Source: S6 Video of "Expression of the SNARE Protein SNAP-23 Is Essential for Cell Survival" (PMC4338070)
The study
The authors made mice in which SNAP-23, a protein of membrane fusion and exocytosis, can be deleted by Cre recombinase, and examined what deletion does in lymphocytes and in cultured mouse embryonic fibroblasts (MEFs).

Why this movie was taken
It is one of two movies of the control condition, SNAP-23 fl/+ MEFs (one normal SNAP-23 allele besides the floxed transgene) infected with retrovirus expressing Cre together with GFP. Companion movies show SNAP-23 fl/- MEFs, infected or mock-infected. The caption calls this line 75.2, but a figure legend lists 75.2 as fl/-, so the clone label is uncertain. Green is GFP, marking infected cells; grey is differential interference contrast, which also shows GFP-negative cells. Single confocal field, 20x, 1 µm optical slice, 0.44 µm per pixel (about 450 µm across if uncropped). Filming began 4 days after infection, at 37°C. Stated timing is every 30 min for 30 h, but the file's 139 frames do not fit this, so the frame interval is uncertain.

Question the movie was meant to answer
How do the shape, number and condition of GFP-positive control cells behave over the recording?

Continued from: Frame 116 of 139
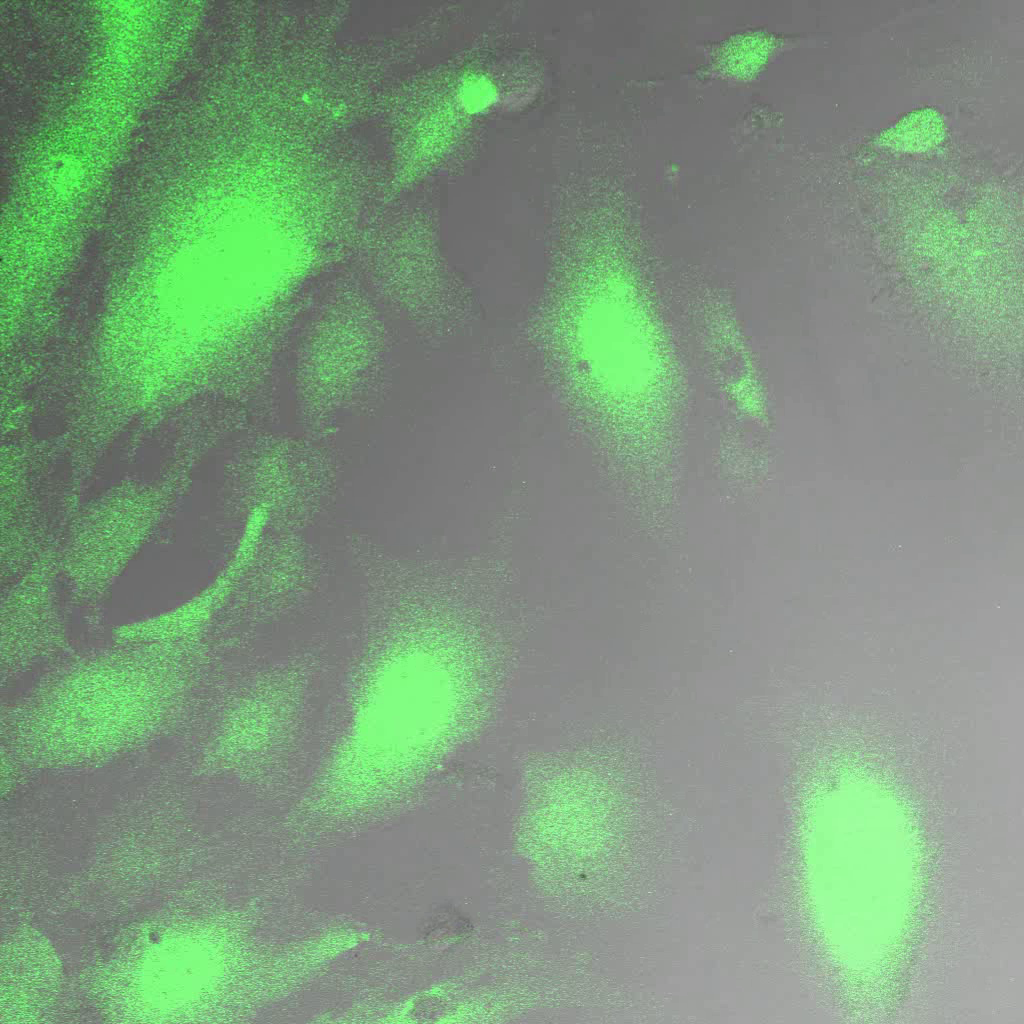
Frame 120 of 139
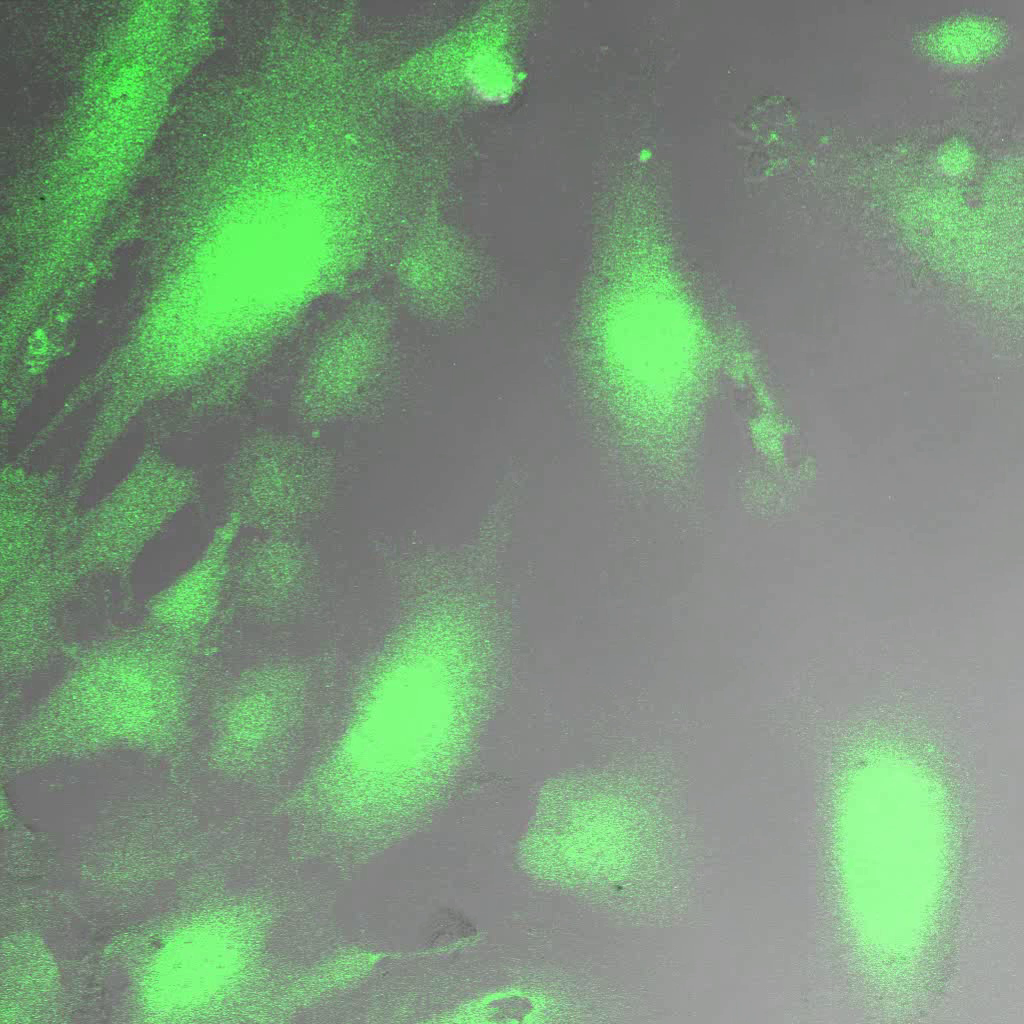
No division is evident; most control fibroblasts retract and re-aim their processes, but one appears to rupture. The small spindle at the upper right, still bright at frame 117, has lost its GFP one frame later, and a granular, GFP-free body lies in its place beside similar debris holding a few GFP specks. Loss of soluble GFP in one frame suggests that its membrane failed. The oval cell later at the top edge is therefore another cell.

The brightest upper-left cell gradually narrows its broad lower-left fan into two slender tails, opening gaps beside its neighbours, probably as myosin draws in membrane between a few lasting adhesions. The curved band along the lower-left gap loses its far end within about one frame and thickens into a wedge, as expected when an anchor under tension lets go. The central cell grows a taper upward and its GFP-excluding spot disappears, so the spot was a transient vacuole or attached debris.

At the top, the small bright sphere turns ragged and stays compact against a spread cell. Earlier mitotic cells split or respread within a few frames, so apoptosis is now favoured. At the upper right, a teardrop-shaped cell rounds and shrinks over a dim sheet, perhaps dying too.

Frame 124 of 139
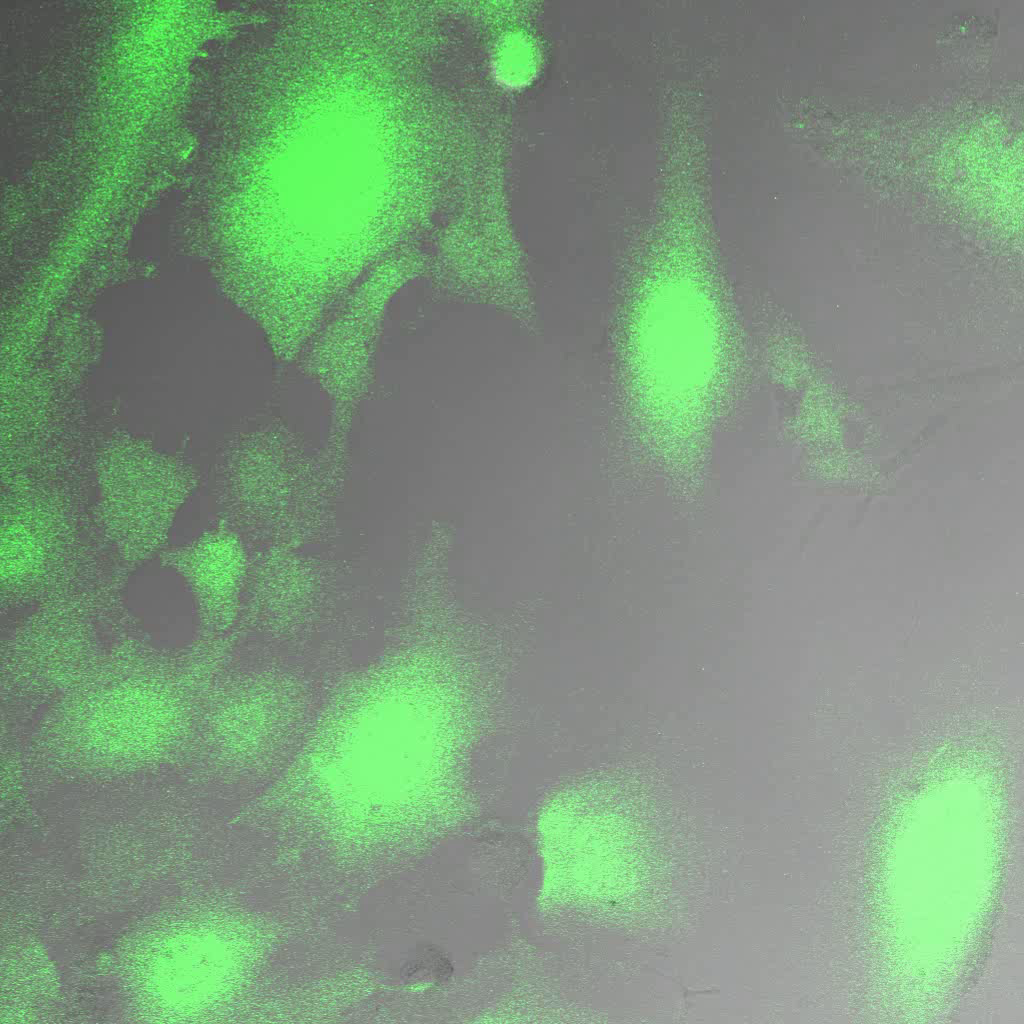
The brightest fibroblast finally releases its rear. Its tails merge into one taper that thins steadily, then let go within one frame, and the body shifts away from them. This fits an anchor failing under myosin tension, as proposed earlier. The opened gap is bordered by smooth arcs, and the nearby gap beside the wedge-shaped cell becomes nearly circular, as expected of taut edges held between anchors.

Beside it, a small oval cell contracts onto thin tethers, becomes a ragged ball, then stretches into a tailed spindle within one frame. With no second daughter evident, reversible retraction is likelier than division. Its neighbour spreads into a concave-edged triangle.

The small top sphere stays compact and has become smoother, so apoptosis remains likely but unproven. At the upper right, the oval cell rounds at the top edge, and at the next frame a granular body without GFP lies close to its place, so it too probably ruptured, unless it left the field. The smaller body I called shrinking first enlarges, then moves out at the right edge, weakening the case for its death. The central cell lengthens its upward taper as its narrow companion separates and flattens.

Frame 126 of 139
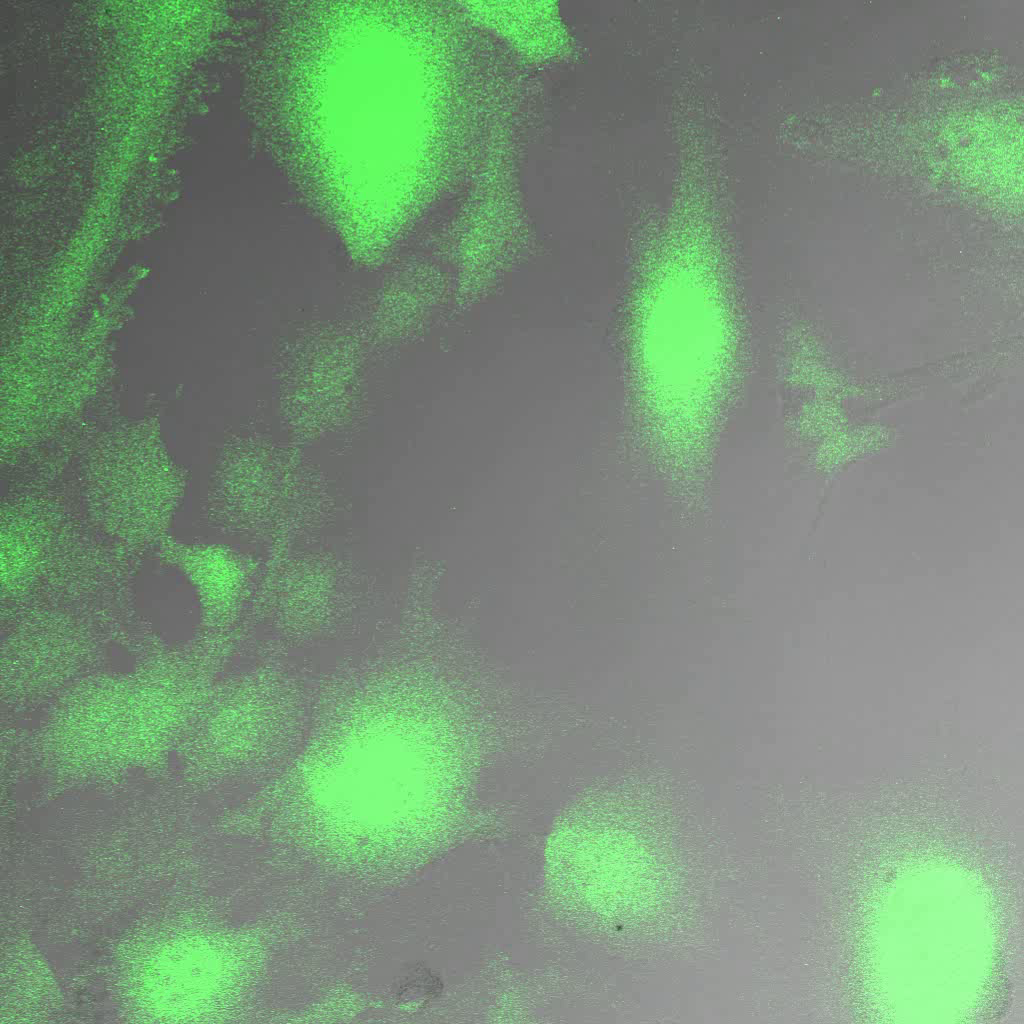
The brightest fibroblast completes its rear release: its broad lower sheet draws up into a blunt point while its bright, probably nuclear, centre shifts upward. The arc-edged gaps merge into one open space, as expected when the edges spanning them lose their anchors. The long sheet across the gap keeps a ragged margin with small GFP-rich projections, either ruffles or retraction fibres.

The tailed spindle beside it becomes two similar dim ovals. I favoured reversible retraction, but the ragged ball followed by two matching bodies makes division more plausible again; overlapping cells pulling apart could look the same.

The compact top sphere persists for one more frame, then an angular, attached cell occupies its place. It may have respread, which would argue against the apoptosis I favoured, but GFP had already appeared at the edge beside it, so another cell may have moved in as the sphere detached.

The saturated cell shortens and glides downward, and the wide cell near it exchanges its concave edge for a convex one, probably after losing its end anchors.

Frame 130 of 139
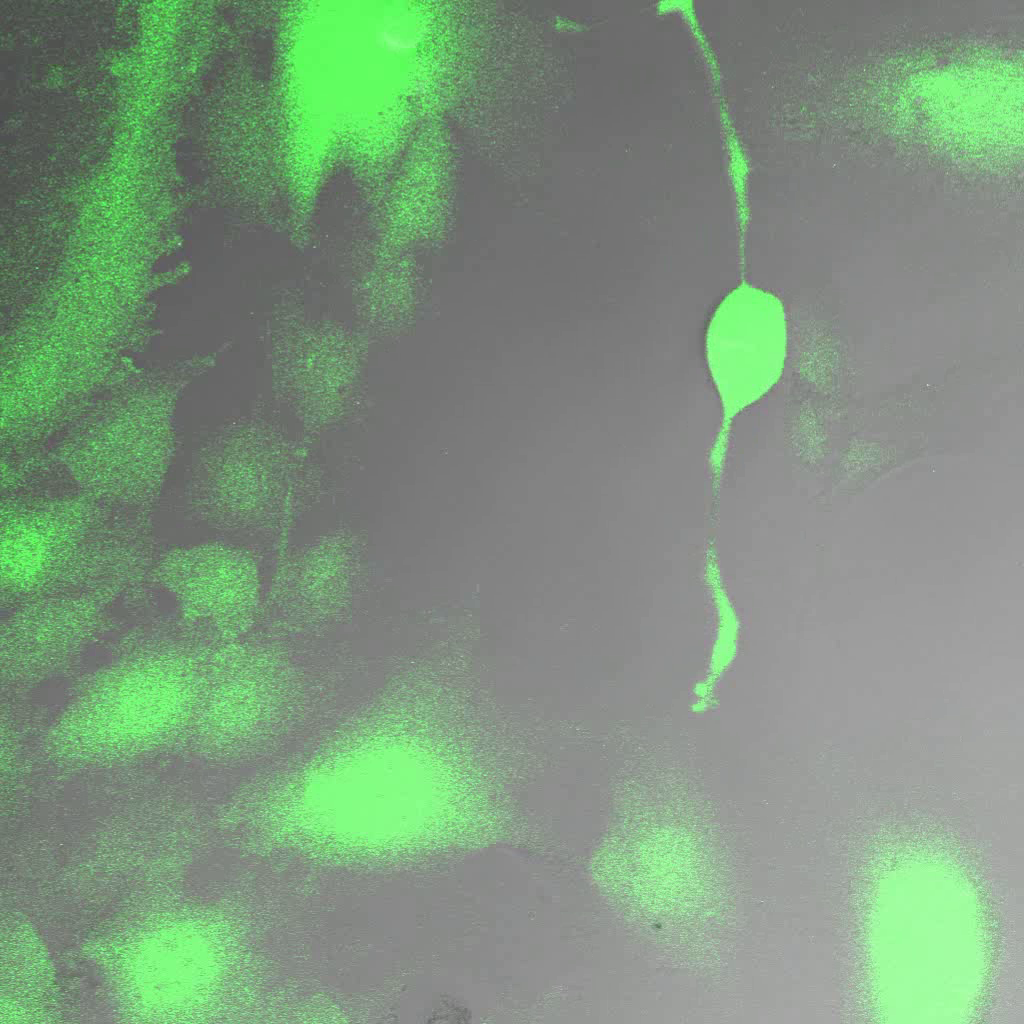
The bright spindle-shaped fibroblast in the open area rapidly withdraws its cytoplasm, probably to enter mitosis. It stays spread and drifts only slightly for two frames, becomes a sharp-edged body with two thick arms in the next, and ends as a teardrop on thin, beaded strands. Myosin contraction against surviving end anchors would draw out such strands, with trapped cytoplasm forming beads. Similar rounding preceded apparent division in neighbours, but no furrow is visible, so simple retraction or early death remains possible.

The wedge-shaped cell does the reverse: it steadily flattens into a polygon, its GFP weakens as it thins, and the round gap beside it nearly closes. The brightest fibroblast moves upward while its blunt rear becomes forked, with one longer tail. A rounded, sharp-rimmed body, probably the compact top sphere, reappears beside it and comes to lie over it, while the angular cell leaves view. The sphere therefore probably never respread, and the angular cell was a different one. The two dim ovals remain spread, consistent with daughters but not proving division.

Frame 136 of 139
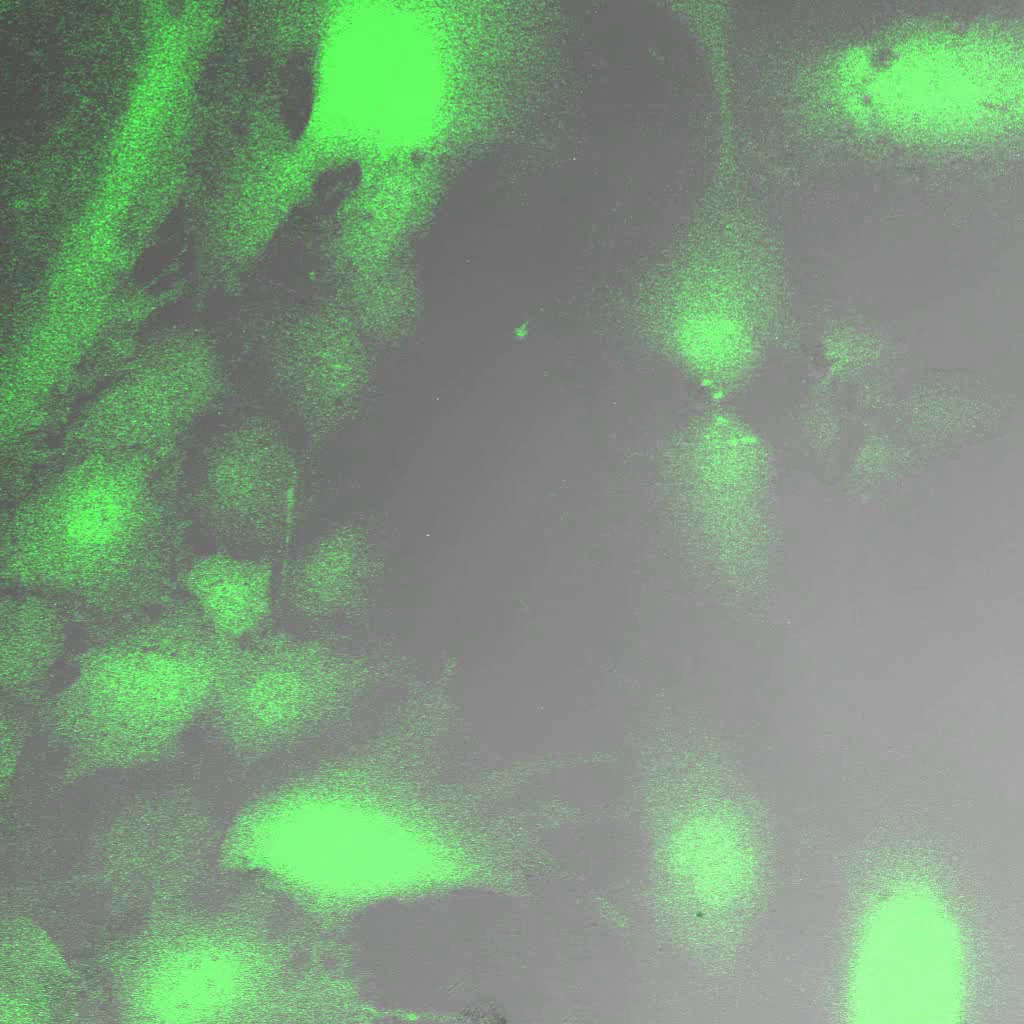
The bright rounded fibroblast divides, which settles its fate and makes it the clearest mitosis in this control movie. It tightens from teardrop to smooth sphere in one frame, then a furrow cuts across its long axis in the next, leaving two lobes that point along the old strands. Each daughter refills its own strand and flattens, fast at first and then gradually. The retained strands therefore served as respreading tracks; in other adherent cells, retraction fibres also help orient the spindle. Tiny GFP-rich bodies persist between the daughters, perhaps a midbody or abscission blebs. The lower daughter is dimmer, probably because it is thinner, though unequal cytoplasm is possible.

Among the small cells, the polygonal one compacts and brightens over the last two frames, either retracting or starting to round. The wide bright cell below shifts toward the group and regains a concave edge, while faint processes extend from its opposite side. Adhesion and surface rebuilding still work late in the recording.

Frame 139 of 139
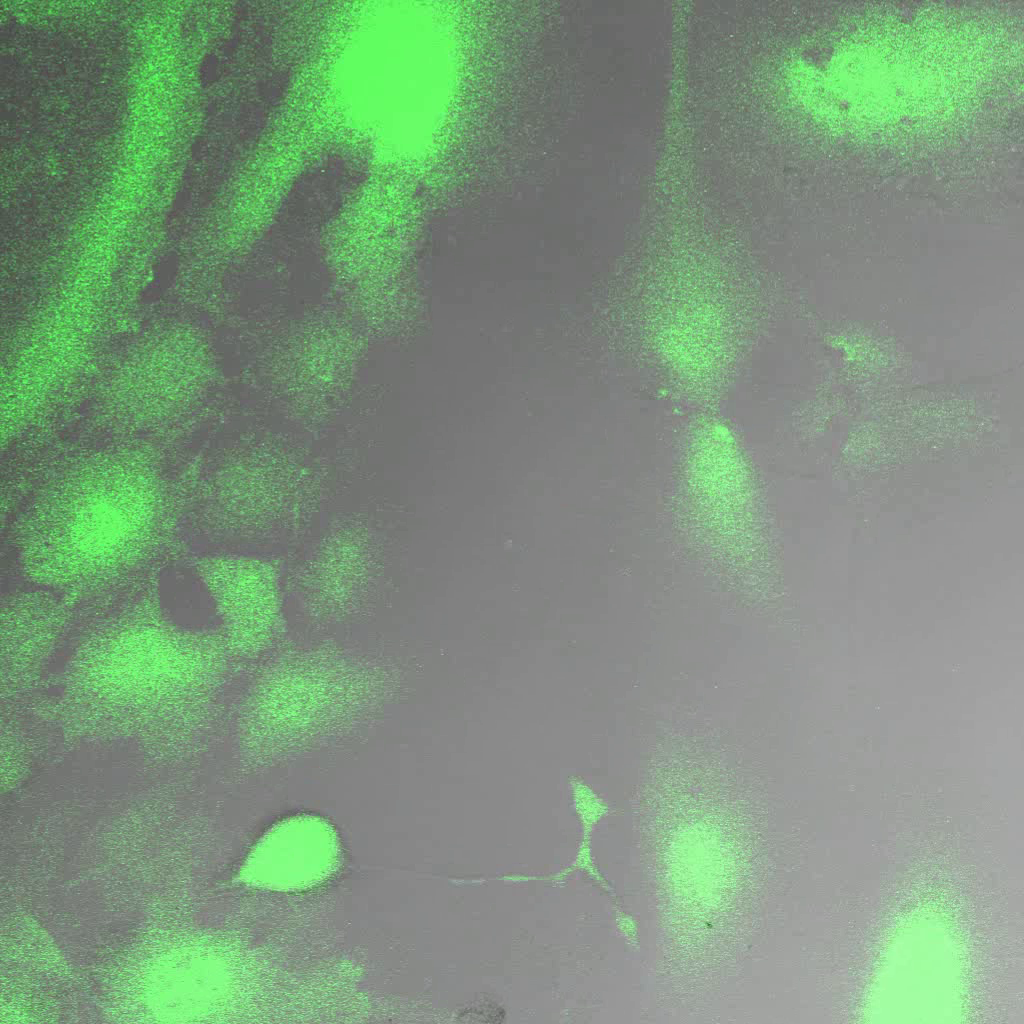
The wide bright fibroblast rounds up, probably for mitosis, so control cells still appear to be entering division as filming ends. It stays spread for one frame, collapses within the next into a sharp-edged triangle, then becomes a smooth teardrop. Its earlier faint processes remain anchored as a branched retraction fibre with GFP-filled swellings at its ends, probably cytoplasm trapped as myosin pulled the body in. The fibre fades next to the body, so it may be thinning, out of focus or severed. The same sequence preceded the neighbour's clear division, but filming stops before a furrow, so death or simple retraction remains possible.

That neighbour's daughters keep elongating in opposite directions. The lower narrows and brightens to nearly match its sister, favouring thickness over unequal cytoplasm; the small GFP-rich bodies move aside, so abscission may be complete.

The polygonal small cell stays attached with taut edges as a gap opens beside it, so I was wrong to suggest it might be rounding.

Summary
Fibroblasts hold their shape by balancing adhesion, actomyosin tension and membrane traffic. SNAP-23 helps SNARE complexes fuse vesicles with the plasma membrane, and the normal allele should preserve it here, although the protein is not imaged. I give frame numbers because the interval is uncertain.

At frame 1 most GFP-positive cells are spread. Division is under way early: a small cell narrows to an hourglass at frame 11, and the brightest cell rounds and gives apparently three cells by frames 16-22. Further probable divisions follow at frames 39-42 and 77-79. The central cell rounds into about four lobes at frame 60, probably an incomplete division. A cluster of apparent mitoses comes around frames 102-105, then mostly migration and tail release through frame 126. One cell retracts by frame 130 and clearly divides by frame 136; at frame 139 another has rounded. Rounding usually takes one to three frames; respreading starts quickly but often finishes more slowly. Between these events several rounded or compact cells suddenly lose their GFP and leave GFP-free bodies, so death runs alongside division.

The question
The movie answers partly. Most GFP-positive control cells stay attached, spread and motile to the end, and they keep dividing (frames 10-12, 39-42, 102-105, 130-136). The field covered by GFP signal grows from roughly a quarter to two fifths, although brightening and migration contribute, and overlap prevents a reliable count. Death is not negligible: cells lose cytosolic GFP within one or two frames at 62-64, 68-69 and 117-118, and probably at 47-48 and 121-122, but there is no general collapse. The other control movie also keeps spread GFP-positive cells, with some rounded cells and debris. In one infected fl/- companion, GFP-positive cells are already largely rounded and clumped at the start, and the GFP-covered area falls from about 9% to under 1%. Cre, infection and imaging therefore seem tolerated by most control cells, but SNAP-23 was not measured, each condition rests on few fields, and the clone label is uncertain.

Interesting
1. The dividing cell's daughters refill strands left during rounding (frames 130-139), and the last rounded cell keeps a branched fibre with swollen ends. Retained adhesions may guide respreading; retraction fibres have been proposed as cues that orient the spindle, although cell-intrinsic cues may also act (PMC7521479). I am fairly confident of the refilling, less of guidance. Test by laser-cutting fibres, with integrin or paxillin imaging and faster sampling.

2. Two large cells seem to divide more than two ways: the brightest gives three lobes and apparently three cells (frames 16-22), and the central cell, with a lobed centre beforehand, splits into about four lobes and then seems to rejoin (frames 59-85). Tetraploid MEFs and 3T3 cells can divide multipolarly, more often when p53 is defective (PMC3208627), so culture-derived polyploidy is a likely source; Cre toxicity is another guess. Confidence is low to moderate, since blebbing or overlap could mimic lobes. Test with histone and centrosome markers and Cre-free controls.

3. Rounded or compact cells lose their GFP abruptly and leave granular, GFP-free bodies (frames 62-64, 68-69, 117-118). This fits plasma-membrane rupture, perhaps secondary necrosis after apoptosis, and means that a GFP count alone misses dead cells. Confidence is moderate to high for loss of membrane integrity, low for the cause. Test with a membrane-impermeant DNA dye, annexin V and caspase inhibition in control and fl/- cells.

